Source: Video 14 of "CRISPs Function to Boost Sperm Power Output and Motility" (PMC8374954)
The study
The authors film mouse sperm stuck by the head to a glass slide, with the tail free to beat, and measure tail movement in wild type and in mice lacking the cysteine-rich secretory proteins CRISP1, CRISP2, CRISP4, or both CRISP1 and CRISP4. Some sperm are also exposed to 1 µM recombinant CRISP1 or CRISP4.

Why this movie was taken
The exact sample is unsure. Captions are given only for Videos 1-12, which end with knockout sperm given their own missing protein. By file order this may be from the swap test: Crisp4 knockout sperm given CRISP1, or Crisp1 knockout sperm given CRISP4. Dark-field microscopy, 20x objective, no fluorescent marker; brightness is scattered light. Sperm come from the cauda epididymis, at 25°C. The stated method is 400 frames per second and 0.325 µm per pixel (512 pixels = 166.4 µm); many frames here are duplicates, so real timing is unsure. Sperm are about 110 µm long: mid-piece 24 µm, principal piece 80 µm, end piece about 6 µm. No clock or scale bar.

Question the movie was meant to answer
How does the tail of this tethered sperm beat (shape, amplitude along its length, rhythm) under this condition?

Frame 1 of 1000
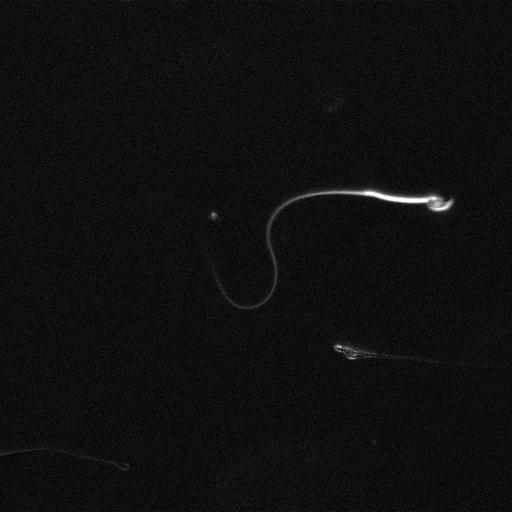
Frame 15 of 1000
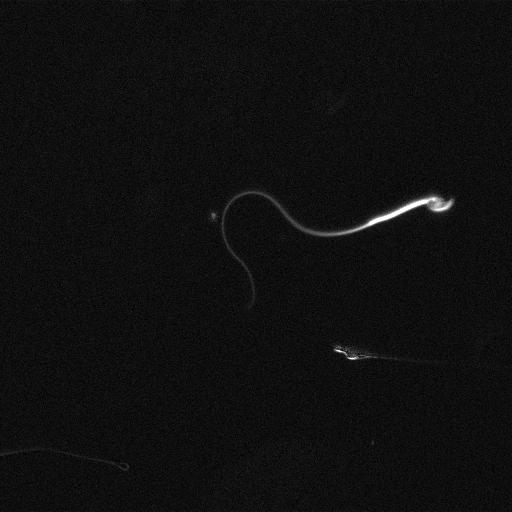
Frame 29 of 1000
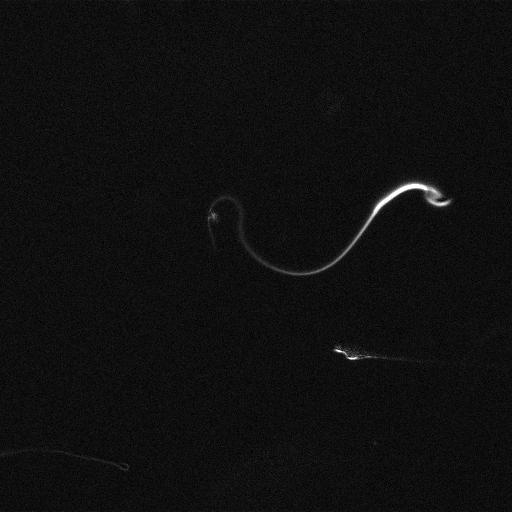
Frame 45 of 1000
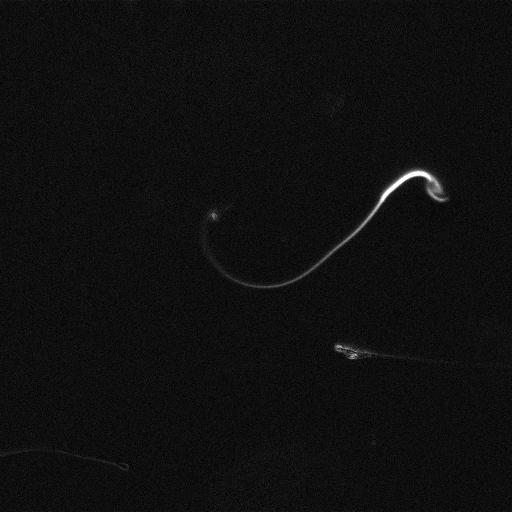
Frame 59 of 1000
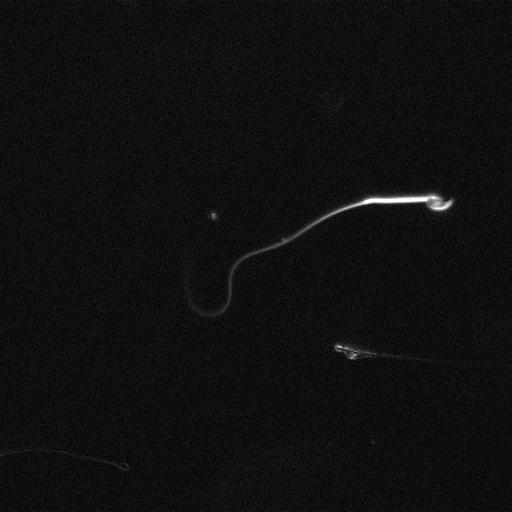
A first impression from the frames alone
Cycles with larger away-from-hook tilt seem to take longer, as if the base moves at a set rate to a variable switching point. In the kymograph the slow rising ramps look roughly parallel, while their sharp peaks vary in height. High peaks near frames 580, 644 and 765 end intervals of about 63-66 frames. Low peaks near frames 160, 702 and 890 end intervals of about 52-58 frames. The opposite troughs look rounder and less variable. If this holds, the period drift and the rocking variability in the notes are one phenomenon. Basal dynein would drive the bend at near-constant speed, with cycle-to-cycle variation in the curvature, load or sliding at which sides switch. A head attachment that yields to different degrees is an alternative. The values are read by eye and one long cycle (ending near 834) has only a middling peak, so the relation is tentative.

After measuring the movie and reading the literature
Longer sperm tail strokes simply switch later
In four of five head-stuck mouse sperm, bigger sideways swings of the head took longer without being detectably faster, so those beats seem to last longer because the swing reverses later.

Two tests came out against the wider form of this idea. The main movie does not show the tight opposite turning point that the first reader saw by eye, and its mid-piece does not bend at constant speed. The cause of reversal could not be tested: no movie measures force, sliding or dynein, and each condition is one cell.

What remains is clear. Over 14 beats of this tethered sperm, head swings that end at a larger tilt take longer (r=0.91), while swing speed is unrelated to how far it goes (r=0.11) and varies by only 7.6%. With 14 beats, partial speed scaling is still possible (exponent 0.13, interval -0.52 to 0.82).

Four other independent sperm were measured. Counting the main cell, rise speed is unrelated to rise amplitude in four of five, and tightly so in Videos 1 and 7. Wild-type Video 1 shows it best: two strokes follow the usual slope but run on to about 45 degrees instead of 14, giving cycles of 52-53 frames instead of about 35. Wild-type Video 3 is the exception, with speed rising with amplitude (exponent 0.69). A direct comparison finds the return stroke scaling its speed more than the rise in three of five cells, but not in the main movie or Video 3. Video 12 cannot count: it is pixel-identical to Video 14.

Mid-piece bend at reversal increases with stroke duration in all five cells, which argues against head slippage as the whole cause. In the main cell bending slows from about 4.5 to 1.5 degrees per frame and lingers near an almost fixed bend, and this late phase varies most (CV 28%). A variable hold before switching therefore describes this cell better than a constant drive to a variable curvature. Early speed, the previous beat and tail shape at the trough did not predict the hold here, at low power; in Video 7 a slower early rise did go with a higher peak.

The source paper plots one frequency per sperm, mean beats and shape loops. None of the figures and tables viewed, including the swap experiment in Supplementary Fig. 7, sets single-beat duration against amplitude. That figure's weak beats also make a Crisp4 knockout plus CRISP1 label for this vigorous movie doubtful. The nearest opened paper publishes cycle times from the same assay but, where read, not this relation. I rate it a new case of known switch-point behaviour, limited to these five cells; it says nothing about CRISP proteins.

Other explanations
1. Yielding head attachment as main cause (about 20%, untested directly). For: head rocks about 65 deg and tilt varies more (CV 11%) than bend (5.8%). Against: bend at switch, independent of lab-frame pivot, tracks duration in 5 of 5; tail-base tilt at peak is unrelated to duration in the main cell (r=0.26, p=0.37).

2. Saturating bend with a noisy end phase (a sub-form of the best explanation; more likely than not for the main cell). For: deceleration, late phase CV 28%. Against as general: Videos 1, 7 and 3 do not decelerate alike.

3. Scaling of speed with amplitude (fixed period). Excluded as full scaling in the rise in 5 of 5 cells (upper CI below 1), but partial scaling is real in Video 3 and not excluded in the main movie.

4. Timing artefact (<5%): stretching time would lower slope as duration rises; slope v duration r=0.00 in the main movie.

5. Definition: at fixed speed longer ramps must reach higher. Hence the test is speed v amplitude, not duration v peak.

6. Distal tail state triggers the switch: no curvature predictor survived correction (permutation p=0.53 main for duration, 0.16 Video 1). Low power; not excluded.

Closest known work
Nearest opened: PMC8159377, same lab and preparation. It splits recordings into about 50 beats, publishes cycle times, and reports an anti-hook mean shape, citing Woolley 2003 for stronger ventral bending at the neck. Left as new: within-cell speed, duration and amplitude of each half-stroke, absent from the passages I read (not the whole paper).

PMC10063217 (opened): curvature-controlled hysteretic switching model for human sperm, fixed threshold; suggests unequal thresholds for the two sides. Same switch idea; no beat-to-beat noise in the passages read.

PMC7616081 (abstract only): Chlamydomonas interbeat fluctuations, waveform noise peaking at stroke transitions. Same idea of noise at reversal; alga. PMC4924999 (abstract): curvature control in Chlamydomonas. PMC5680276 (abstract): second harmonic in tethered human sperm.

Constant-sliding-speed work in sea urchin sperm and geometric-clutch work in bull sperm are leads from memory, not found in these searches and not tested.

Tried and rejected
- Troughs less variable in the main movie: no (Levene p=0.74).
- Rise/return difference in the main movie: not shown; its return speed v amplitude is r=0.37, ns.
- Previous trough or previous fall predicting ramp length: r=0.11 and -0.07. Lag-1 autocorrelation is near 0 in the main movie, -0.21 to -0.36 in Video 1 (not tested for significance).
- Early rise time predicting final peak: no in four cells (r=0.04, 0.05, -0.33 p=0.10, 0.05); yes in Video 7 (r=0.58, p=0.006).
- Tail curvature around the trough as predictor: fails permutation.
- Late time v peak (r=0.93-0.98): near definitional, not used.
- Constant rate of mid-piece bending: rejected.
- Hook-side rule: rejected by Video 3.
- Video 12 as a repeat: rejected, same recording.
- Genotype comparison: one cell each, unsafe clocks; not attempted.

